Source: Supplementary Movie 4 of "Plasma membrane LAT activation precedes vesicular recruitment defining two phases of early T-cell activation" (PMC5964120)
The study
LAT, a transmembrane adapter protein needed for T-cell receptor signalling, is found at the plasma membrane and in intracellular vesicles. How each pool contributes to signalling microclusters is debated. The authors image Jurkat T cells with several light and electron microscopy methods as the cells are activated.

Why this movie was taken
To follow both labels through the whole cell volume during activation. A Jurkat cell expressing LAT-neon green (green) and Halo-VAMP7 (red, a marker of vesicles that partially colocalizes with intracellular LAT) was dropped on a coverslip coated with stimulatory anti-CD3ε antibody (Hit3a). Lattice light sheet microscopy; each frame is a maximum intensity projection, shown from the side in a single panel, with the coverslip side at the bottom. Imaging began soon after activation; zero is the first image collected. The printed clock runs from 00:00:00 to 00:03:45 (read as h:min:s), about 2.3 s per frame if evenly spaced. The magnification changes: the scale bar reads 7 µm in the first frame and 4 µm in the last.

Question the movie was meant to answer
How are LAT and VAMP7 distributed relative to the stimulated surface, and how does this change over time?

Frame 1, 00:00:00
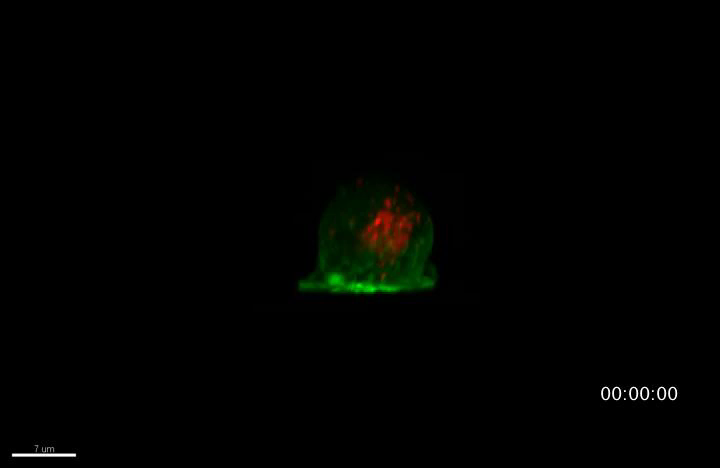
A Jurkat T cell is already gripping the anti-CD3ε coverslip, and its LAT and VAMP7 occupy largely different places. The antibody crosslinks T-cell receptors. From other work, Lck then phosphorylates the receptor chains, ZAP-70 docks on them and phosphorylates LAT, and LAT recruits Grb2, Gads–SLP-76 and PLCγ1 into microclusters that drive calcium entry and actin remodelling. LAT could reach those sites from the plasma membrane within seconds, or arrive later on vesicles; VAMP7, a vesicle SNARE that supports fusion, marks candidate carriers. The movie can show whether and when that store approaches the contact.

Activation is under way at time zero: the cell has spread a thin skirt roughly 15 µm across beneath a still-rounded body, as expected from receptor-driven actin polymerization. LAT is brightest along this contact, with fainter signal outlining the sides and dome, so a surface pool is already at the stimulated face. One bright LAT mass just above it may be a membrane fold or a vesicle cluster. VAMP7 vesicles mostly gather about 6 µm up, off-centre, probably around the centrosome and Golgi, with only a few puncta near the base. The projection collapses depth, so overlap alone would not prove shared vesicles.

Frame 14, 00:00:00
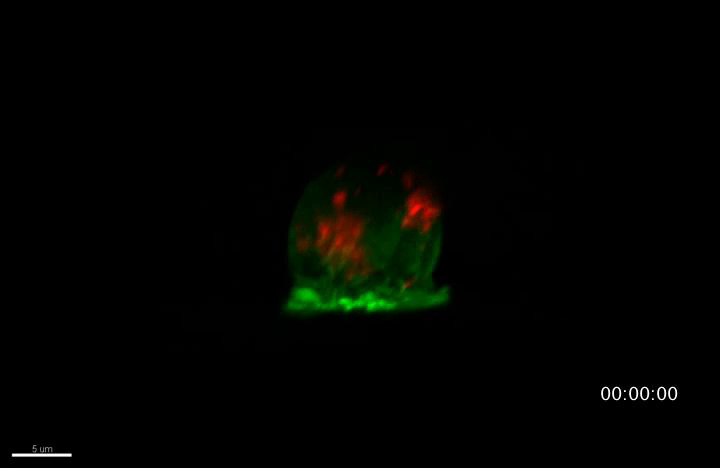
The cell has not moved on in time: the clock still reads zero while the viewpoint turns around it and zooms in, so none of the apparent vesicle movement is transport. The new angle corrects my earlier reading of one VAMP7 store: at least two groups had been lying one behind the other. The broader group sits lower, reaching to within about 2–3 µm of the contact; a compact group lies some 7 µm across from it, high against the far side. The nucleus probably fills much of the space between them. The lower group is the better candidate for a pericentrosomal store, but nothing here marks the centrosome.

LAT remains concentrated at the stimulated face from every angle, with bright patches in the contact that could be microclusters or folded membrane. Only a few VAMP7 vesicles lie close to it. Faint LAT overlaps the lower VAMP7 group, which is compatible with some shared vesicles but unproven in projection.

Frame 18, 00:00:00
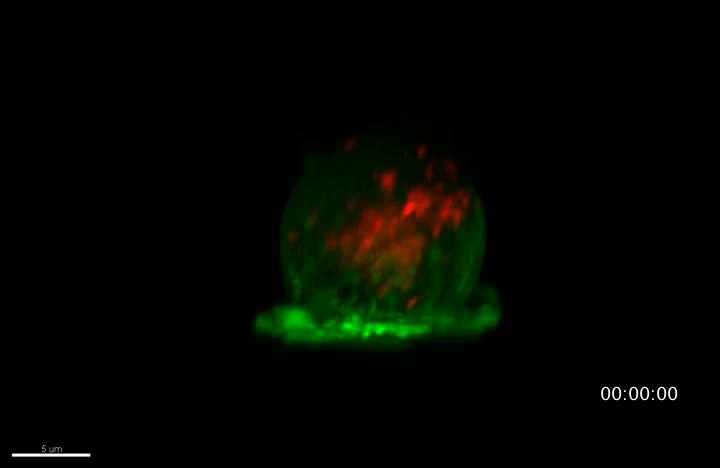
The T cell is still held at clock zero while the viewpoint turns and zooms, so the two VAMP7 groups have not merged; the high group has only come to lie almost behind or in front of the lower one.

The rotation does help with LAT. A dim LAT signal stays with the lower part of the broader VAMP7 group, about 3–4 µm above the contact, as the angle changes. That makes chance overlap less likely and supports a real intracellular LAT pool beside, or partly on, VAMP7 vesicles. The high group carries little visible LAT, so the VAMP7 compartment is probably mixed.

At the spread margin, a LAT-outlined flap curls up about 2 µm, probably an actin-driven ruffle. The bright LAT mass on the opposite margin has no VAMP7, which favours folded membrane over a VAMP7 vesicle cluster. The nearest clear VAMP7 punctum sits roughly 1.5 µm above the LAT-rich contact, and nothing yet shows delivery.

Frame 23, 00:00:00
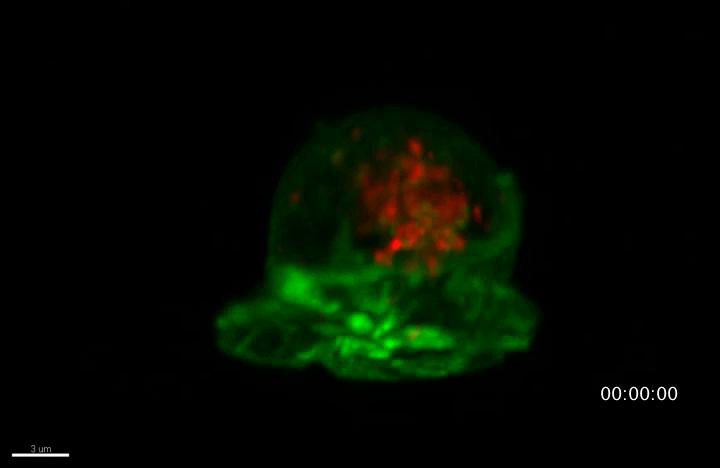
The T cell is still at clock zero, so the apparent descent of the high VAMP7 group comes from the viewpoint tilting to show the contact obliquely, not from vesicle transport. The tilt shows how unevenly LAT is arranged there: bright patches and streaks lie near the middle, with a dimmer, ridged skirt about 17 µm across. Several patches are elongated and 2–4 µm long, larger than typical TCR microclusters. Since streaks also rose from the contact in side view, many are probably actin-supported membrane folds, with any true microclusters among them.

The lowest VAMP7 punctum now overlies a LAT patch, but edge-on it sat about 1 µm above the contact, so this is line-of-sight overlap, not docking. By contrast, a small spot high in the dome keeps both signals throughout the tilt, making it a good candidate for a vesicle carrying LAT and VAMP7. Dim LAT also stays with part of the main VAMP7 group, strengthening the case for an intracellular pool.

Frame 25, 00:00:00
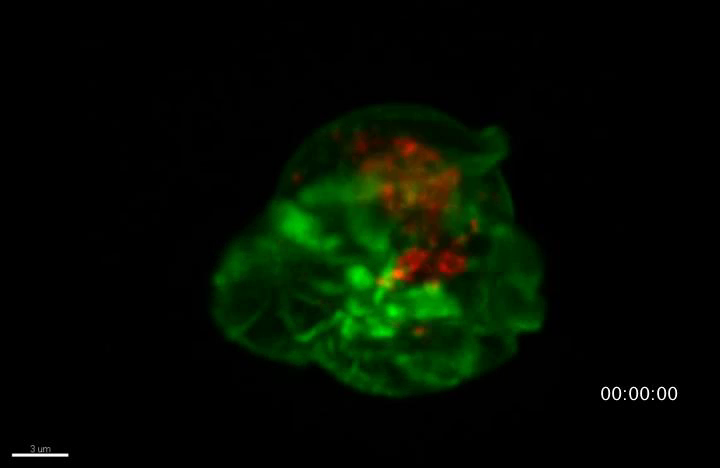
The T cell is still at clock zero. The further tilt separates structures that had overlapped, and no vesicles have been transported. Two VAMP7 clusters about 1.5 µm across now stand apart from the broader group. One looks ring-like, which would fit a large late endosome or several vesicles packed together, since VAMP7 is known from late endosomal and lysosomal membranes.

These clusters lose the LAT tint they had from other angles, while LAT from a neighbouring band now overlies the broader group. I overstated the case for LAT on the main VAMP7 group: some of that overlap was line-of-sight. The small dual-signal spot in the dome has no distinct LAT peak here, where it comes to lie against the LAT-outlined dome edge. It had kept one through the preceding tilt, unlike a VAMP7-only punctum near it, so it remains a candidate carrier. The lowest VAMP7 punctum has slid off its LAT patch, confirming that it was not docked there.

LAT also lines thin ridges running out into the skirt and a fold protruding from the cell body, supporting membrane folding, probably actin-driven, as a source of bright LAT.

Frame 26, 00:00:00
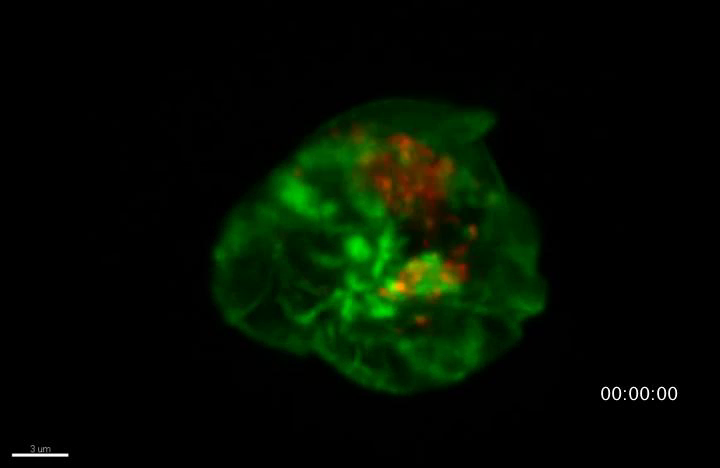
The T cell is still at clock zero, so the mixed LAT–VAMP7 patch that has just appeared is not vesicles fusing with or recruiting LAT. As the viewpoint swings toward a more face-on look at the contact, a LAT-rich patch and the two VAMP7 clusters slide over each other by about 2 µm. Such a large shift over a modest tilt places them several micrometres apart in depth, with the LAT patch probably at or near the stimulated membrane and the clusters well above it, perhaps as the compact high group.

A small spot at the clusters' edge shows both signals from both angles, but bright LAT lies beside it each time, so shared cargo is only possible. The broader VAMP7 group now resolves into many puncta with patchy LAT, fitting a mixed population.

LAT streaks near the middle of the contact keep their shape through the tilt, so they are real elongated structures, probably folds or ridges, and largely free of VAMP7.

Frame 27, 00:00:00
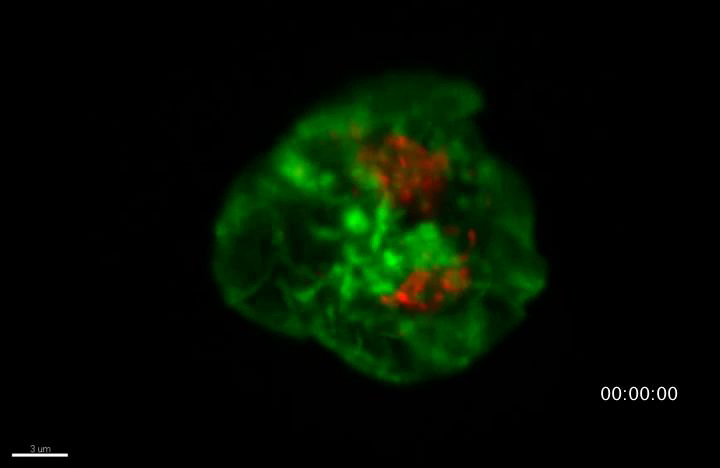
The T cell is still at clock zero. The mixed LAT–VAMP7 patch comes apart only because the viewpoint keeps turning, not because cargo is sorted. The LAT patch shifts together with the streaks and round spot of the contact, so it very likely belongs to the stimulated membrane. The VAMP7 clusters slide past it by nearly 2 µm and are left with little LAT. The broader VAMP7 group shifts somewhat less against the contact, which fits a lower position in the cell and supports identifying the clusters with the compact high group.

The small spot I kept as a possible shared carrier splits into a LAT spot that stays with the contact and a VAMP7 punctum that stays with the clusters, so that candidate is lost. Several mixed-looking puncta in the broader group also lose their LAT signal. Some dim LAT remains there, so an intracellular pool is still possible, but at time zero bright LAT and VAMP7 lie mostly on separate membranes.

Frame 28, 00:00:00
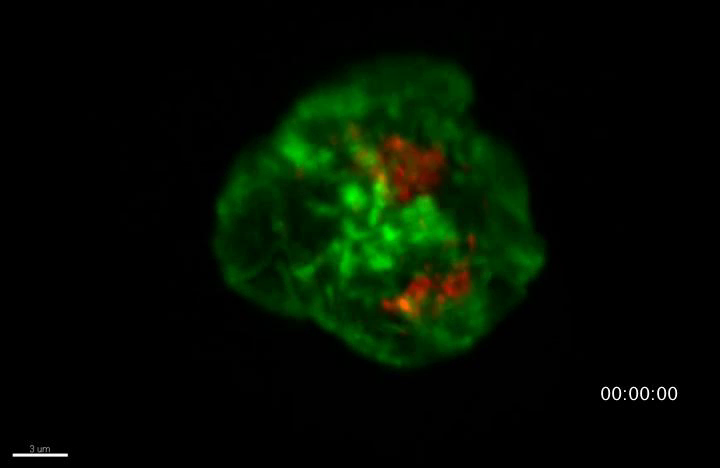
The T cell is still at clock zero, so the new mixed LAT–VAMP7 signal reflects the turning viewpoint rather than vesicle recruitment. LAT streaks, the round spot and the broad patch shift together by about 1.3 µm, as expected for structures on or near the stimulated membrane. The two VAMP7 clusters hardly shift, leaving a gap of 1–2 µm between them and the patch they had bordered. The broader VAMP7 group also stays put while a LAT streak slides under its flank, producing the mixed signal there.

One cluster punctum now shows strong LAT, but a LAT patch of the skirt previously lay just beside it and has moved by the right amount to pass beneath. It is therefore a weak candidate carrier. Conversely, a VAMP7 punctum hidden in a bright LAT mass separates from it, so it belongs to a different depth. Most VAMP7 remains above the LAT-rich contact, with no delivery shown.

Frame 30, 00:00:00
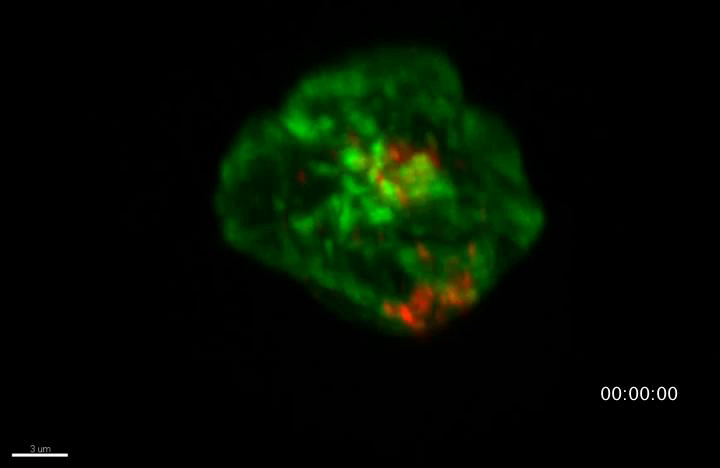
The T cell is still at clock zero, so the large mixed LAT–VAMP7 patch that has formed is a product of the turning viewpoint, not VAMP7 vesicles gaining LAT. The round LAT spot, the streaks and the broad LAT patch again shift together, now by about 2 µm, carrying the patch across the broader VAMP7 group, which barely moves.

The two VAMP7 clusters also barely move, shifting slightly the opposite way. Over this step they and the broader group slide against the contact by almost the same distance, about 2.4 and 2.2 µm, so it does little to separate their heights. The clusters now reach the edge of the LAT outline, probably because the skirt no longer lies behind them. The punctum I kept as a weak candidate carrier has lost its LAT signal and can be dropped.

A few small VAMP7 puncta emerge as the LAT streaks slide off them, so they too sit at another depth. Bright LAT at the stimulated face remains largely separate from VAMP7.

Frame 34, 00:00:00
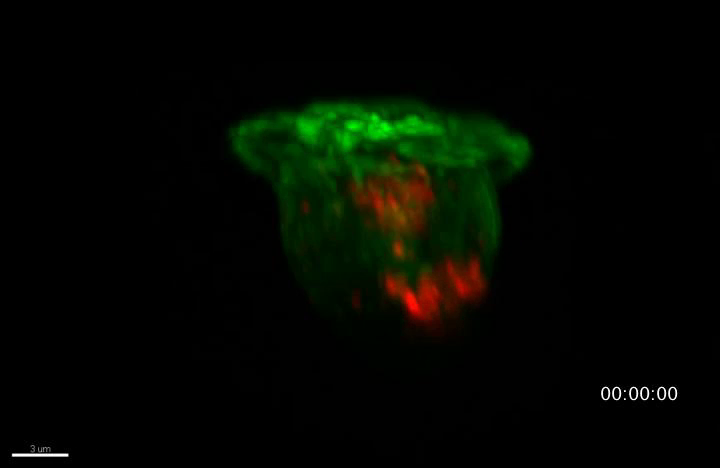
The T cell is still at clock zero, turned to a near side view with its stimulated face uppermost, so VAMP7 has not withdrawn from the contact. The bright LAT streaks, spot and broad patch flatten together into a low band, so any folds among them are low, and microclusters remain possible. The mixed LAT–VAMP7 patch disappears as that band slides off the broader VAMP7 group.

The broader group appears roughly 3–5 µm from the contact and the two VAMP7 clusters roughly 7–10 µm, which identifies the clusters as the compact high group. The contact is not quite edge-on here, though, and the two groups lie on opposite sides of the body, so the remaining tilt stretches their difference in height. The earlier side view, with the groups spread apart laterally, put their centres only about 2 µm apart in height, near 5.5 and 7.5 µm.

With the contact out of the line of sight, dim LAT still tints part of the broader group and a small punctum between the groups. That modestly revives an intracellular LAT pool, although LAT in the side membranes could contribute. The high clusters show almost no LAT.

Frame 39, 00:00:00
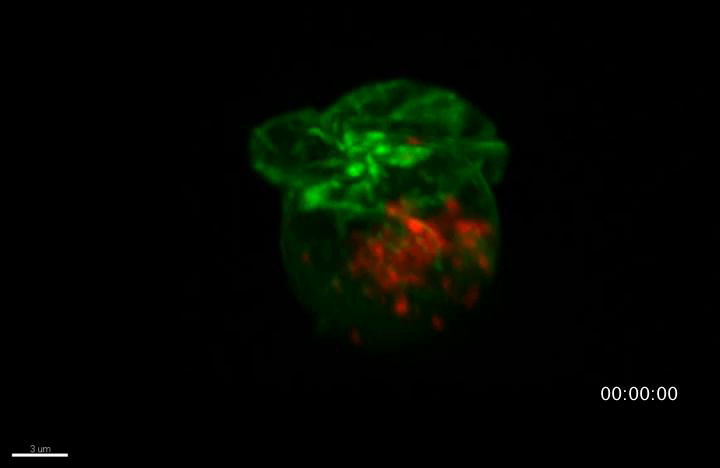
The T cell is still at clock zero, so the apparent merging of the two VAMP7 groups and their approach to the contact come only from the viewpoint swinging through an exact side view. There, LAT at the stimulated face flattens to a band about 1 µm thick. The bright streaks must therefore be low ridges or signalling patches in the contact membrane, not tall folds. One broad patch and a few fine strands do extend slightly further into the cell.

The nearest clear VAMP7 punctum lies about 1.5 µm inside that band. It then slides across a LAT streak and out the other side, so its brief mixed signal is overlap, not docking. A curved LAT-lined ridge, probably a fold of the body membrane, similarly crosses a bright VAMP7 cluster and tints it.

Dim LAT persisted within the broader VAMP7 group in exact side view, with the contact out of the way, modestly supporting an intracellular pool.

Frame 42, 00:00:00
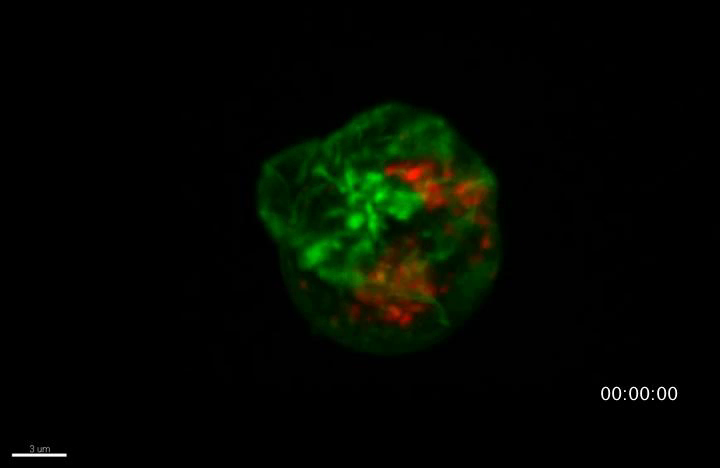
The T cell is still at clock zero, so its VAMP7 groups separate only because the viewpoint keeps tipping over the dome, now looking down through the cell body at the contact beyond. Against the LAT-rich patch, the high group slides by about 5 µm and the broader group by only about 1 µm. Because the groups lie on opposite sides of the body, most of that contrast reflects their lateral positions rather than a large difference in height. A brief strong LAT–VAMP7 overlap forms as the high group crosses the patch, then vanishes, so neither cargo sharing nor docking is shown there. The lone VAMP7 punctum near the contact shifts by just over 1 µm before the high group hides it, consistent with the earlier estimate of about 1.5 µm inside.

Within the broader group, diffuse LAT remains while the curved LAT-lined ridge sweeps across and off most of it, so that ridge is not its only source. This fits an intracellular LAT pool near VAMP7 vesicles, possibly around the Golgi or centrosome, but the adjoining skirt could now contribute. The high group remains largely LAT-poor.

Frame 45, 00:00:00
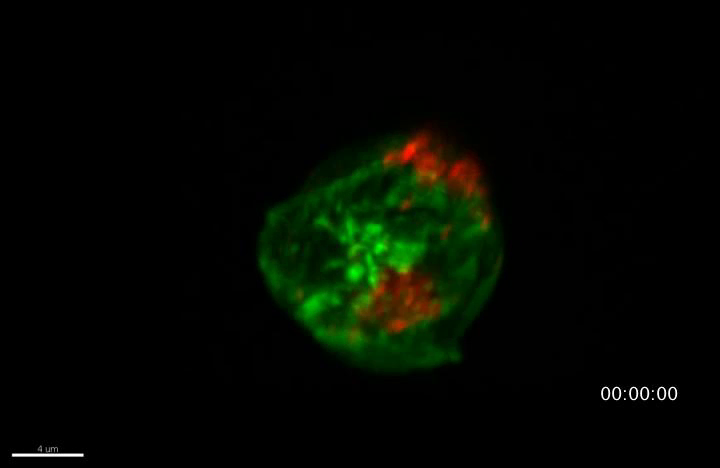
The T cell is still at clock zero, so the viewpoint's continued swing over the dome, rather than vesicle transport, spreads the VAMP7 groups apart. Against the LAT streaks and patch of the stimulated face, the high group slides about 4 µm and the broader group about 2 µm, which fits the high group lying farther from the contact. The high group now projects past the LAT-outlined skirt, probably still inside the dome, whose side membrane is only faintly labelled.

A small VAMP7 punctum uncovered as the high group slides away moves almost with the contact LAT. It therefore probably lies near the stimulated membrane, and may be the lone punctum lost from view earlier. It is not on bright LAT, so docking is not shown.

As the curved LAT ridge and neighbouring band move off the broader group, most of its LAT tint fades. Much of that tint was therefore overlapping membrane, although some patchy LAT remains and an intracellular pool stays possible.

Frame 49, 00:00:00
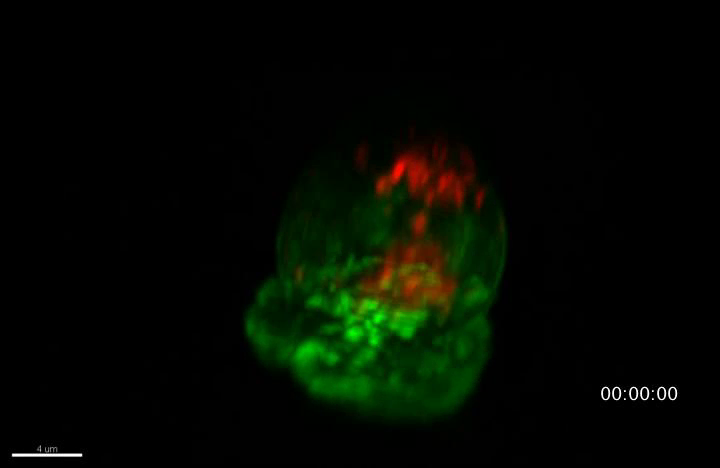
The T cell is still at clock zero. The viewpoint swings from a face-on look at the contact to an oblique side view with the dome uppermost, so the broader VAMP7 group has not climbed away from the stimulated face. Against the broad LAT patch it slides about 5 µm and comes out on the dome side, making a strong mixed signal that mostly clears. Shared cargo is not shown by that overlap.

The tint left on the group is largely a curved LAT ridge, which had lain apart from it and moved with the contact. This further weakens the case for an intracellular LAT pool there.

The faint LAT outline of the body, about 13 µm wide, now encloses the high VAMP7 group, confirming that it sits inside the dome, still LAT-poor. Below, the LAT-rich margin forms rounded lobes, probably actin-supported folds, with very little VAMP7.

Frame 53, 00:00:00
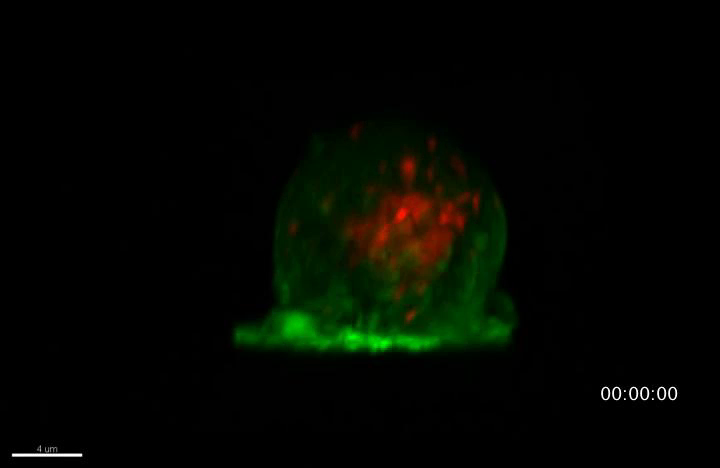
The T cell is still at clock zero. The viewpoint has returned to an almost exact side view with the stimulated face at the base, so the VAMP7 groups are not merging or moving.

Read edge-on, the two groups overlap in height, the broader one centred about 6 µm above the contact and spanning several micrometres, the bright clusters at about 7 µm. They are therefore separated more laterally, on opposite sides of the body, than vertically.

LAT collapses into a bright band just over 1 µm thick, with fine strands rising about 1 µm further, a raised mass near one margin and a curled flap at the other. These are probably actin-supported folds. The lowest VAMP7 punctum remains a little over 1 µm inside, undocked.

Dim LAT persists on the lower flank of the broader group, 4–5 µm up and clear of the contact, and the small dome spot set apart from both groups again carries a LAT peak on its VAMP7, while a VAMP7-only punctum near it has none. That favours an intracellular LAT pool and makes the dome spot the best candidate for a vesicle holding both proteins, though side membrane may contribute.

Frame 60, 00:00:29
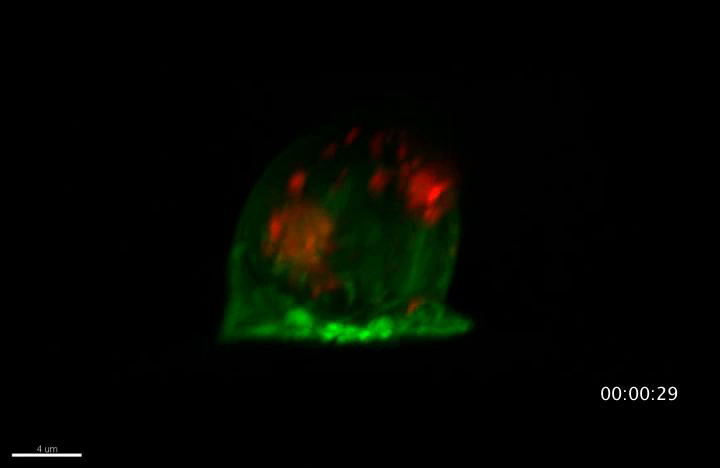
The T cell is now moving through time, about 29 s, but its viewpoint is still turning, so the VAMP7 groups' separation to about 7–8 µm is mainly rotation that uncovers their known spacing on opposite sides of the body. The dim gap between them fits the nucleus.

Height above the coverslip is less affected by this turn, and it shows no delivery yet. The broader VAMP7 group stays centred about 5.5 µm above the contact and the compact one about 7.5 µm, as at time zero from the same angle. The lowest punctum remains a little over 1 µm above the LAT-rich contact, so it has not visibly fused.

LAT stays concentrated in the contact. Its bright central patches look more rounded, possibly signalling clusters reorganizing, though the new angle could do this alone. The broader VAMP7 group shows a diffuse LAT tint well clear of the contact, only about a tenth stronger than from this angle at time zero, while the compact group stays LAT-poor. LAT is therefore not clearly recruited there. The asymmetry matches the paper's unstimulated cell, where LAT fills the outline of one of two VAMP7 groups, which makes an intracellular LAT pool likely here too, although overlapping side membrane could contribute.

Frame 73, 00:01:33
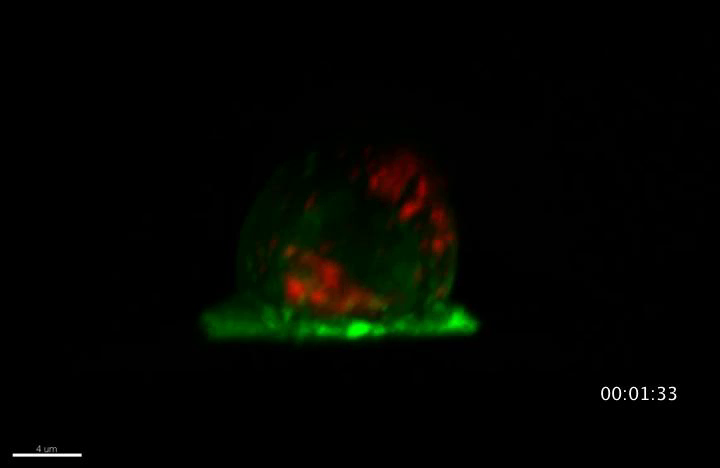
The T cell now moves its broader VAMP7 group toward the stimulated face. The group's centre drops from about 5 to 2.5 µm above the contact, mostly between about 40 and 63 s, then its lower part extends along the base toward the middle. The contact stays edge-on, so turning cannot explain this descent. Its speed, roughly 0.1 µm/s, and collective movement fit dynein pulling the centrosome and its surrounding vesicles toward activated receptors, as known in other T cells (PMC7817182), though neither is labelled. The compact group stays high, loosening into puncta strung down the far cortex. Traffic also runs the other way: the low VAMP7 punctum, overlaid by LAT from about 34 to 54 s, lies about 1.3 µm up, and then a punctum on that side, probably the same one, climbs to nearly 4 µm by 73 s. It moves away from the contact rather than visibly fusing.

LAT was already concentrated at the contact before this arrival. Its skirt flattens and spreads from about 14 to 16 µm, while several central patches give way to one dominant bright focus, possibly signalling-cluster consolidation. Contact LAT rises by roughly a tenth as LAT over the body falls by about 40%, probably because folds and side membrane settle toward the base, with some bleaching. VAMP7 now lies within about 1 µm of the contact, but fusion or LAT delivery is not shown.

